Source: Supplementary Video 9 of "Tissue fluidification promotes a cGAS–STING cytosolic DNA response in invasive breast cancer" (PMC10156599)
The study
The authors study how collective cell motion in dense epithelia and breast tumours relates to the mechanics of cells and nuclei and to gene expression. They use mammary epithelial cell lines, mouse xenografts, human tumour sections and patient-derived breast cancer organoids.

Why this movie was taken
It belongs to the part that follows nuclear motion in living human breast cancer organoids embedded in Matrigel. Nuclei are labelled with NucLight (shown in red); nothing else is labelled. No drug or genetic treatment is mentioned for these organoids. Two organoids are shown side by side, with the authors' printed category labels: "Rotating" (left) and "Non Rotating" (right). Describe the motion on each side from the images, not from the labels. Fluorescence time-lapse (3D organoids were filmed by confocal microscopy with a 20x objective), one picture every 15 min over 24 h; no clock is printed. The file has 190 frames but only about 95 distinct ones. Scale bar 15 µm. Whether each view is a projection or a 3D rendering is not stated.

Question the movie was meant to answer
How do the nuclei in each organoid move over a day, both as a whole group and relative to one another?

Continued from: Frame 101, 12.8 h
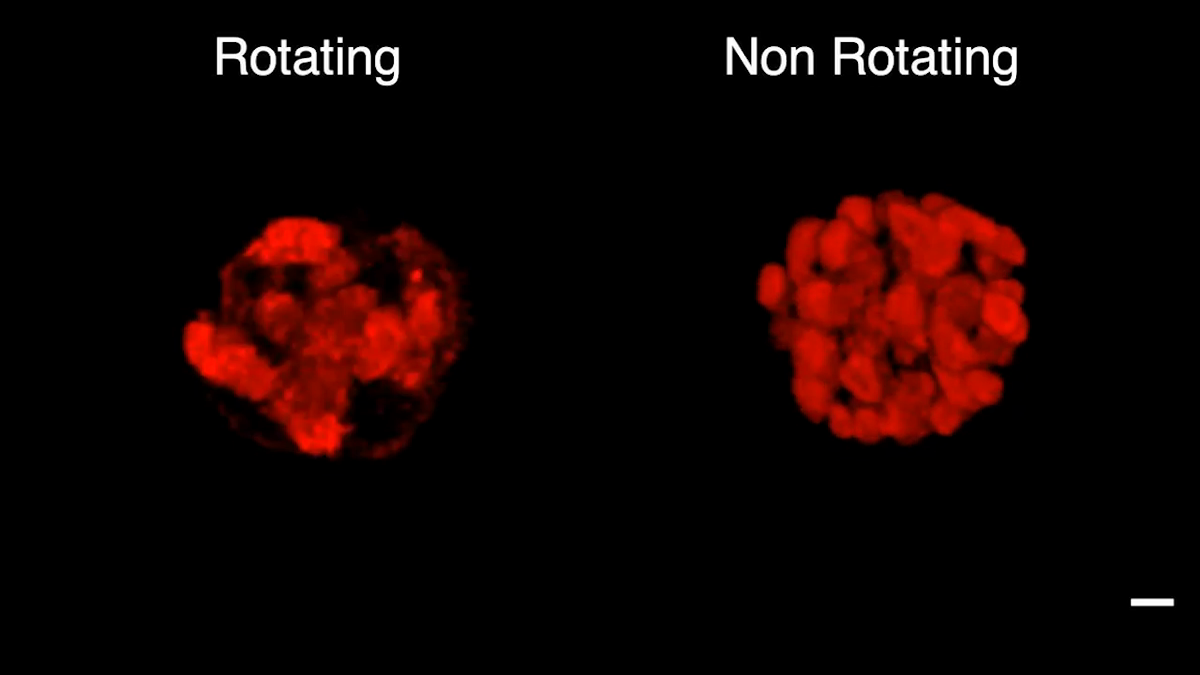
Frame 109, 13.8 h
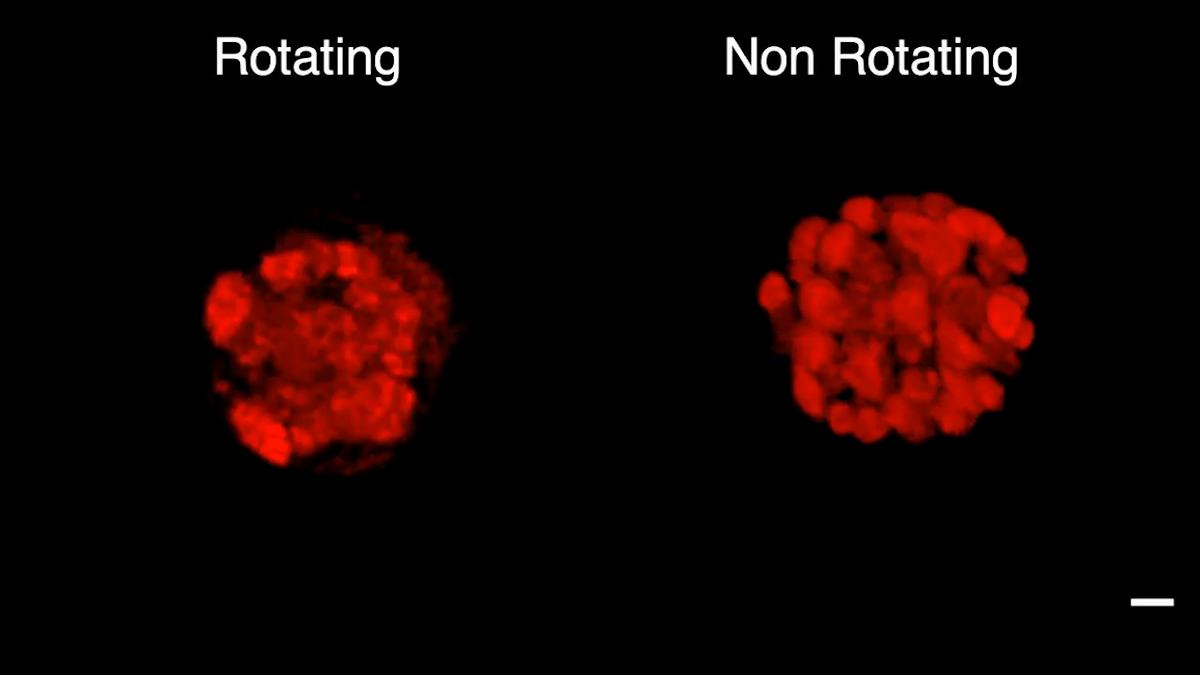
The left organoid's cells keep turning clockwise while closing the gaps between them. The bottom nucleus slides about 20 µm leftward, though the lower crescent drifts several µm the same way, so the turn itself is slower than that suggests. The left-flank pair climbs by roughly 12–14 µm and swings upright along the rim, the top group moves right and inward, and the cells on the right flank slide into the lower-right gap left open at 12.8 h. This looks like followers catching up, which would suit coupled cells that stretch apart and bunch, though nuclei entering from another depth could also fill the space.

An inner nucleus seems to travel outward toward the upper left, supporting slippage or a tilted axis. The right-rim nucleus I called static now shifts inward and loses its outline, so its place in the border is doubtful; the dim outer arcs still lag behind the turn.

The right organoid's cells keep their neighbours. The gap beside the right-edge pair closes again, consistent with small reversible adjustment or changing depth.

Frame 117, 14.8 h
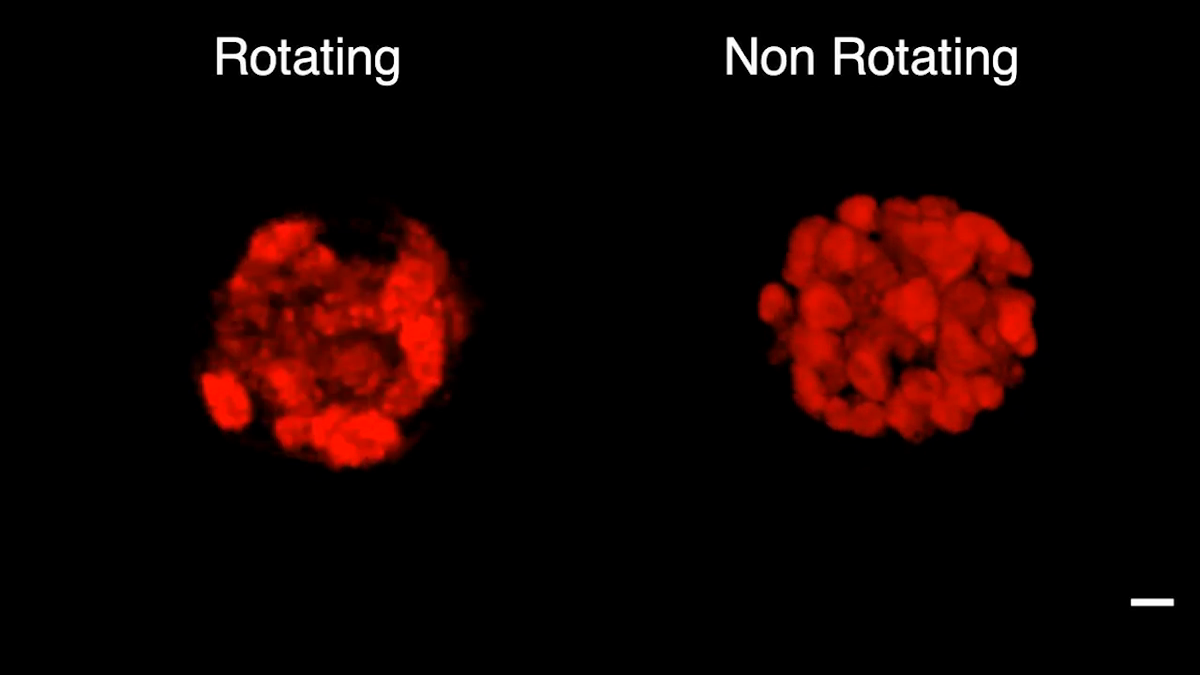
The left organoid's clockwise turn weakens and looks patchy, falling from about 27° per hour at 13.8 h to about 12° by 14.8 h. The lower-left nucleus still moves clockwise, about 16 µm up and outward, but half of that comes in the first step. The left-flank nucleus climbs about 12 µm by 14.3 h and closes up behind the upper-left one, which moves outward rather than around. The nearest bottom nuclei stay almost in place, and the one at lower right moves mainly outward. The cells have probably not lost their coordination: the authors' companion 3D measurement, of what appears to be this organoid, keeps a nearly constant total speed near 50° per hour while its axis tips away from the viewer.

Bright nuclei line the right side from 14.6 h, leaving a gap at the top. Upper cells may have advanced into that flank, but the change is too abrupt to track, and such a tipped turn would also bring nuclei in from another depth. These nuclei overlap the zone of the dim crescent, so a permanently separate shell now looks less certain.

The right organoid's cells keep their neighbours. The leftmost nucleus slips about 5 µm downward and a small gap opens below the central nucleus, suggesting local adjustment or changing depth without shared turning.

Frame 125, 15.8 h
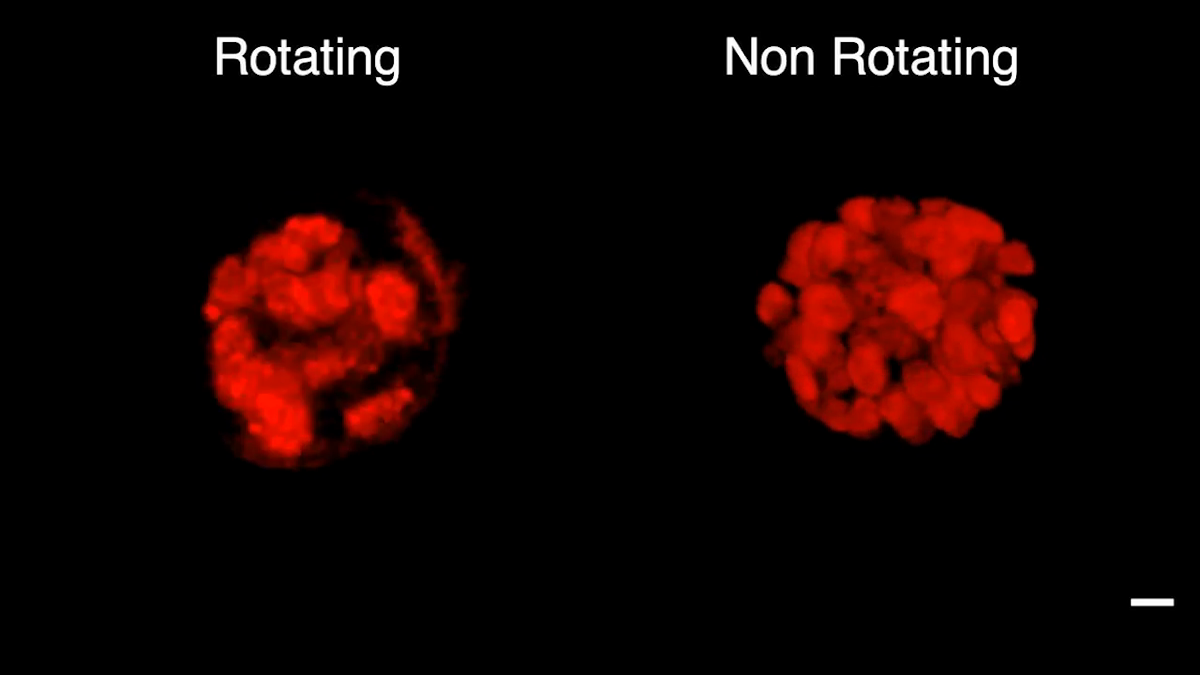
The left organoid's cells turn mainly across the line of sight. The clockwise turn of the rim sinks to about 10° per hour between 15.1 and 15.6 h and picks up again only at the end, to nearly 30°. The bottom group carries on throughout, sliding about 25 µm leftward and slightly up and bunching against the slower left-flank cells, while the right and top flanks advance little. A large inner group meanwhile appears to cross the middle from right to left by about 30 µm, and a right-side nucleus moves inward. Cells crossing the visible face against the top rim's motion is what a tilted axis would produce. In the authors' companion 3D measurement the same organoid, as far as can be judged, speeds up to over 70° per hour at this time, mostly about an axis near the image plane. Much of the apparent slippage is therefore probably projection, though inner cells could still move independently.

As the right-hand cells move in, the dim crescent stays behind across a dark gap. This restores support for a separate border, which I doubted at 14.8 h.

The right organoid's cells keep their neighbours through shifts of about 1–3 µm. A small gap opens beside the upper-right nucleus, consistent with local adjustment or changing depth.

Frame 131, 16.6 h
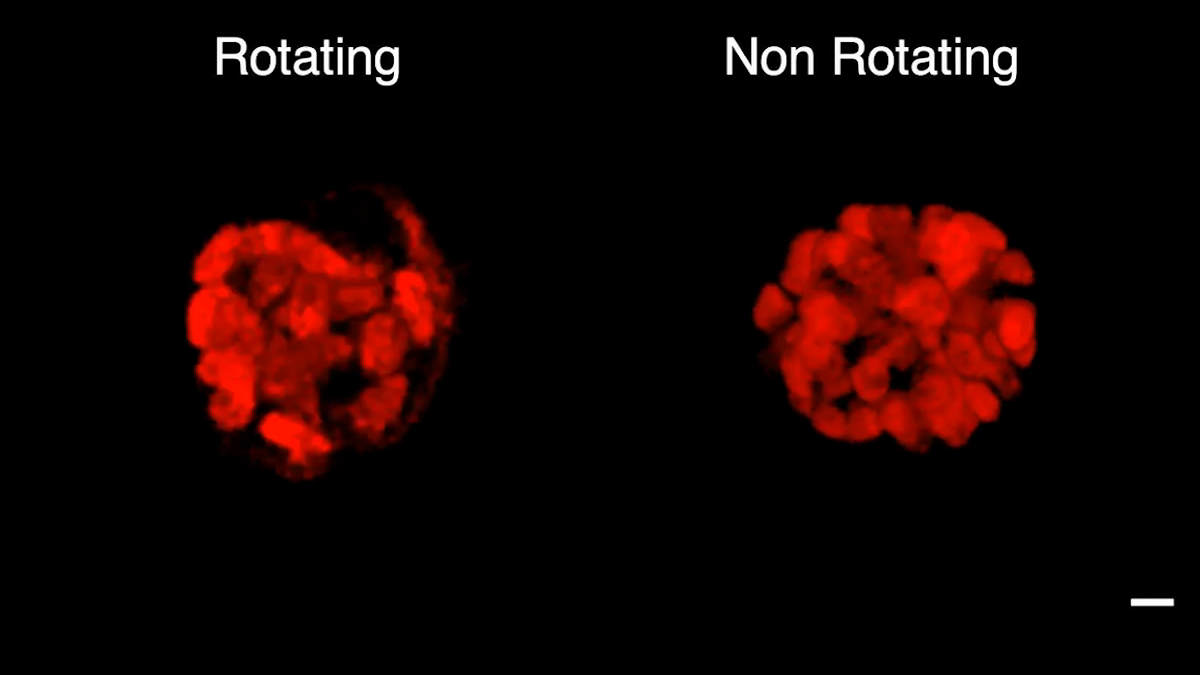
The left organoid's cells keep the clockwise turn, but unevenly, and the group spreads outward on one flank. The lower-left cells slide about 15–17 µm outward and slightly up, mostly after 16.3 h. The left-flank cell above climbs roughly 10 µm by 16.3 h and then nearly stalls. The right-hand nucleus best matches one sliding about 9 µm down by 16.1 h; later identities there are unclear.

The left flank bulges outward by up to 9 µm at 16.3 h, then evens out into a smoother row, while the crescent barely moves. That fits cells pushing or crawling against a yielding border there, perhaps softened Matrigel, though a sideways wobble is possible. The central gap widens and then partly refills, and a bright bottom nucleus appears at 16.6 h without a traceable path, so movement in depth probably contributes.

The right organoid's cells drift about 2–3 µm downward together and keep their neighbours. The nucleus between the lower gaps shifts about 5 µm as the gap beside it widens, suggesting local adjustment or changing depth.

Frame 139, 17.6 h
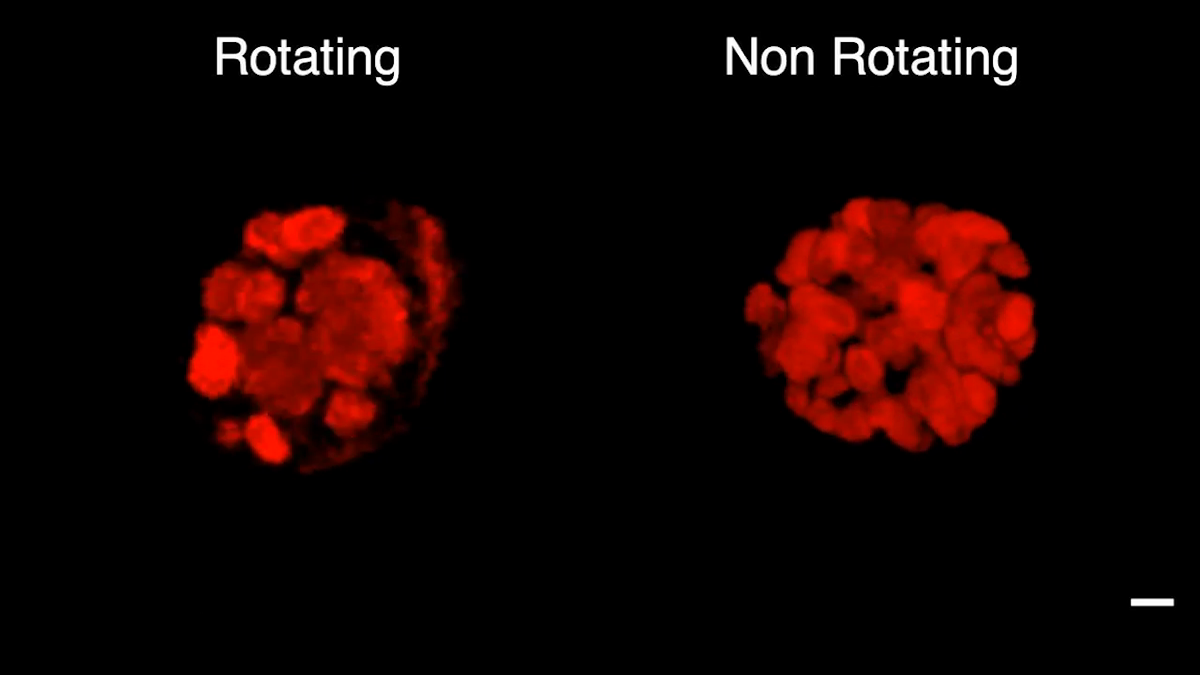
The left organoid's cells keep turning clockwise, but at about half the pace of the previous hour, roughly 16–20° per hour, and the motion looks piecemeal. The left-flank nucleus climbs about 9 µm by 17.1 h and then stalls. The bottom nucleus holds still until 17.1 h, then slides about 10 µm leftward, mostly in the last step, while the top nucleus moves rightward only about 7 µm after 17.0 h. A swing of the axis explains this better than lost alignment: in the authors' companion 3D measurement the whole ball still turns at about 60–65° per hour, only a small part of it about the viewing axis. Unequal speeds between neighbours may add to the uneven look.

The right-hand nucleus slides down, then inward from the crescent, and merges visually with a dim central mass about 40 µm wide. Outer nuclei stand apart around it. Cells being carried through the depth viewed would overlap and lose their outlines like this, though inner cells pulling together would look similar.

The right organoid's cells keep their neighbours. The leftmost nucleus shifts about 3 µm outward and a gap opens left of the central nucleus, consistent with local adjustment without shared turning.

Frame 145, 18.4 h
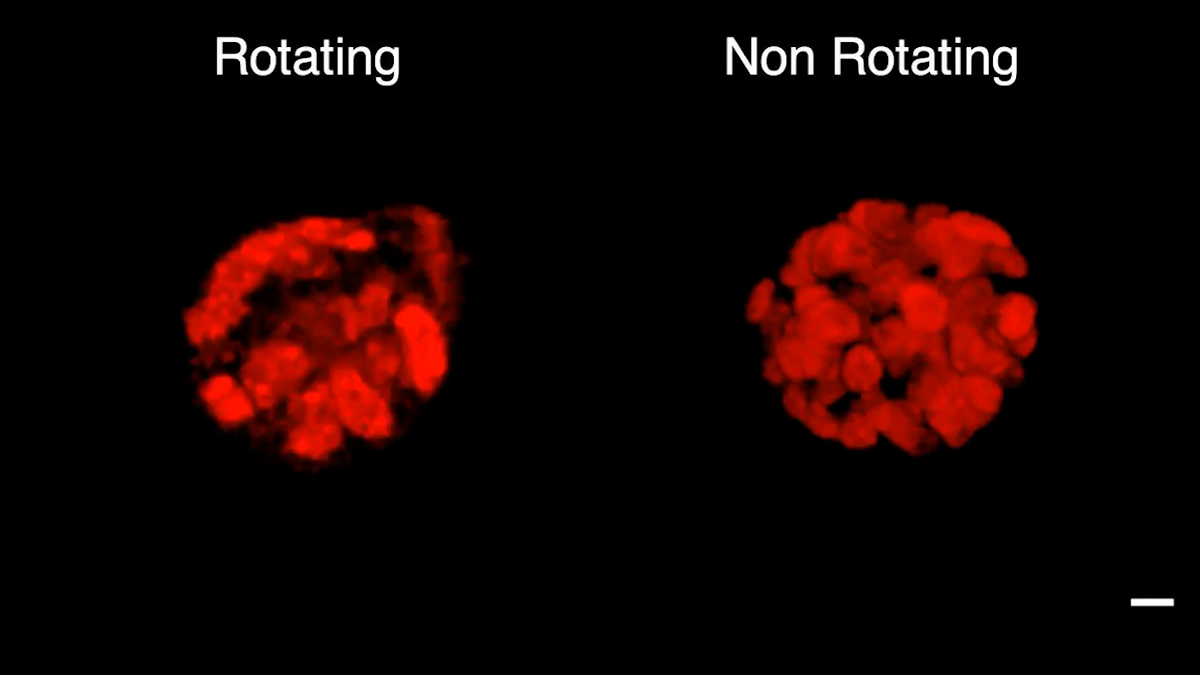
The left organoid's clockwise turn picks up slightly, to about 25° per hour, and is carried mainly by the lower cells. The lower-left nucleus climbs outward about 19 µm in even steps of 6–7 µm, roughly 35° per hour. A likely match for the bottom nucleus slides about 16 µm leftward and down, a bright right-rim nucleus descends about 12 µm from 17.9 h, and the tip of the top group advances about 10 µm rightward. The gain is small beside the motion across the view: the authors' companion 3D measurement shows the ball still turning fast, near 60° per hour, with a roughly steady part of it about the viewing axis. The crescent again lags behind.

The left-flank nucleus dims by 17.9 h, then upper-left nuclei join visually into a continuous arc above a dark gap. The cells may be flattening and lining up along the border, but overlap of nuclei or a shift in depth could also give this. The central mass breaks into separate nuclei within about half an hour, so at 17.6 h it was more likely overlap than inner cells pulling together.

The right organoid's cells keep their neighbours. The gap left of the central nucleus narrows and a small upper-left gap opens, consistent with reversible local adjustment or changing depth.

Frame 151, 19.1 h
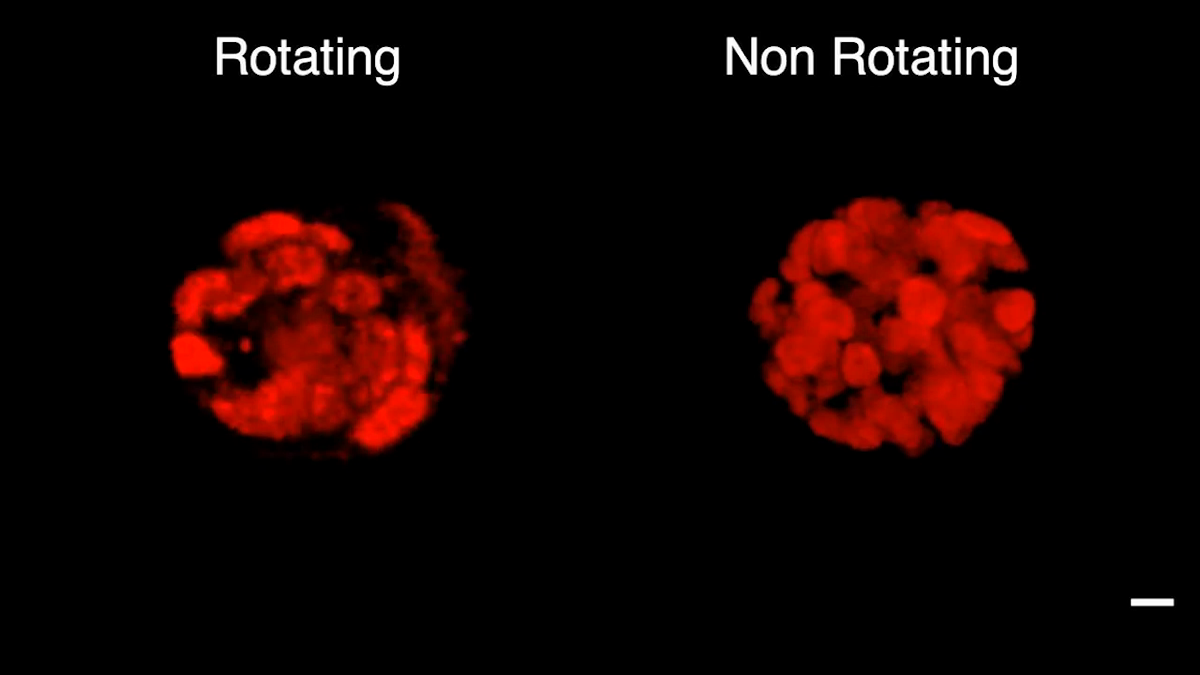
The left organoid's lower cells keep turning clockwise, but those at the top do not follow. The lower-left nucleus climbs about 19 µm in 45 min, close to its earlier pace. The best bottom match sweeps roughly 30 µm leftward and begins to rise, while the right-rim group slides toward the lower right. The left-flank cell ahead barely moves, so the climbing one closes on it, and the tip of the top group retreats about 8–9 µm leftward. Traction may be locally misaligned, or the axis may be swinging. An inner nucleus seems to cross leftward and up beneath the top row, as a tilted axis predicts, but a second nucleus beside it at 19.1 h makes that track uncertain.

The continuous upper-left arc splits within 15 min, so it was a brief alignment or overlap rather than lasting flattening along the border. The crescent does not join the turn.

The right organoid's cells drift about 2 µm upward together and keep their neighbours. The gap left of the central nucleus reopens, again suggesting reversible adjustment or changing depth.

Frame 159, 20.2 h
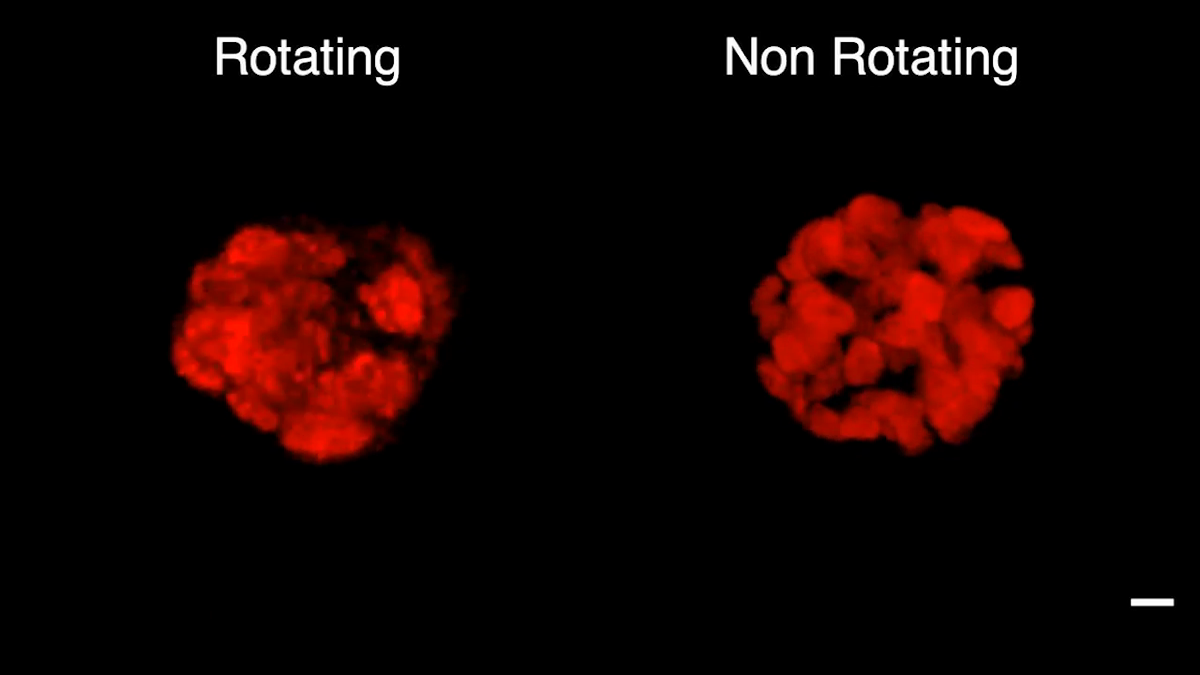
The left organoid's cells again turn clockwise on both top and bottom, at a fairly even 20° per hour or so, so the top's failure to follow at 19.1 h was brief. The whole ball is probably slowing even so: in the authors' companion 3D measurement of what appears to be this organoid, total speed drops from about 47 to 35° per hour over this hour. The bright lower-right nucleus slides about 23 µm along the bottom, mostly in even 7 µm steps, roughly 30° per hour. The right-rim nucleus descends and moves inward by 10–15 µm. A top-row nucleus best matches one that breaks from its neighbours after 19.5 h and travels about 20 µm onto the right flank in half an hour. It catches a slower nucleus there and the two overlap.

The left-flank cell stays nearly stalled while a follower climbs about 20 µm into it, closing the gap inside that flank. Cells thus bunch behind slow neighbours, though blurred outlines at 20.2 h suggest overlap in depth too. The crescent still lags.

The right organoid's cells keep their neighbours. The lower gaps widen and join into a cleft above the bottom group, suggesting slow local loosening or changing depth without shared turning.

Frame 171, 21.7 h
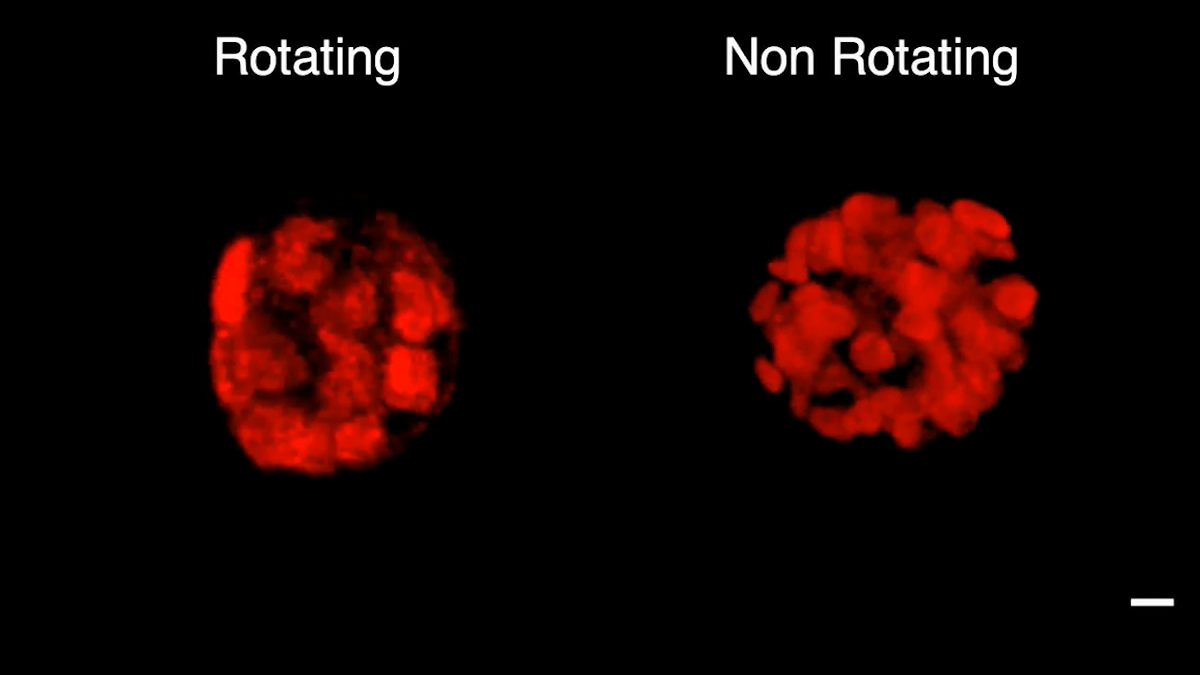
The left organoid's clockwise turn stops. The rim turns at about 12° per hour just after 20.2 h, stands nearly still by 20.7 h, and drifts slightly the other way up to 21.7 h. The flanks no longer agree: a top nucleus moves about 12 µm rightward between 20.7 and 21.7 h, while on the right flank the nuclei overlapping at 20.2 h part into two by 20.9 h without descending, and the one below moves several µm outward and slightly up. Two changes probably combine. In the authors' companion 3D measurement, of what appears to be the same organoid, the ball slows to about 30° per hour and its axis swings into the image plane, so the remaining turn carries cells through the depth viewed rather than around the rim.

The left-flank bulge retracts by about 13 µm, mostly by 20.9 h, and its elongated nucleus narrows along the rim while climbing only slowly. The border or cell tension may be pressing these cells back, though a turning or replaced nucleus would look similar. The thin lower-right arc stays outside.

The right organoid's cells keep their neighbours. A leftmost nucleus separates slightly, and the cleft narrows and divides again, so the loosening at 20.2 h looks reversible, if not a depth effect.

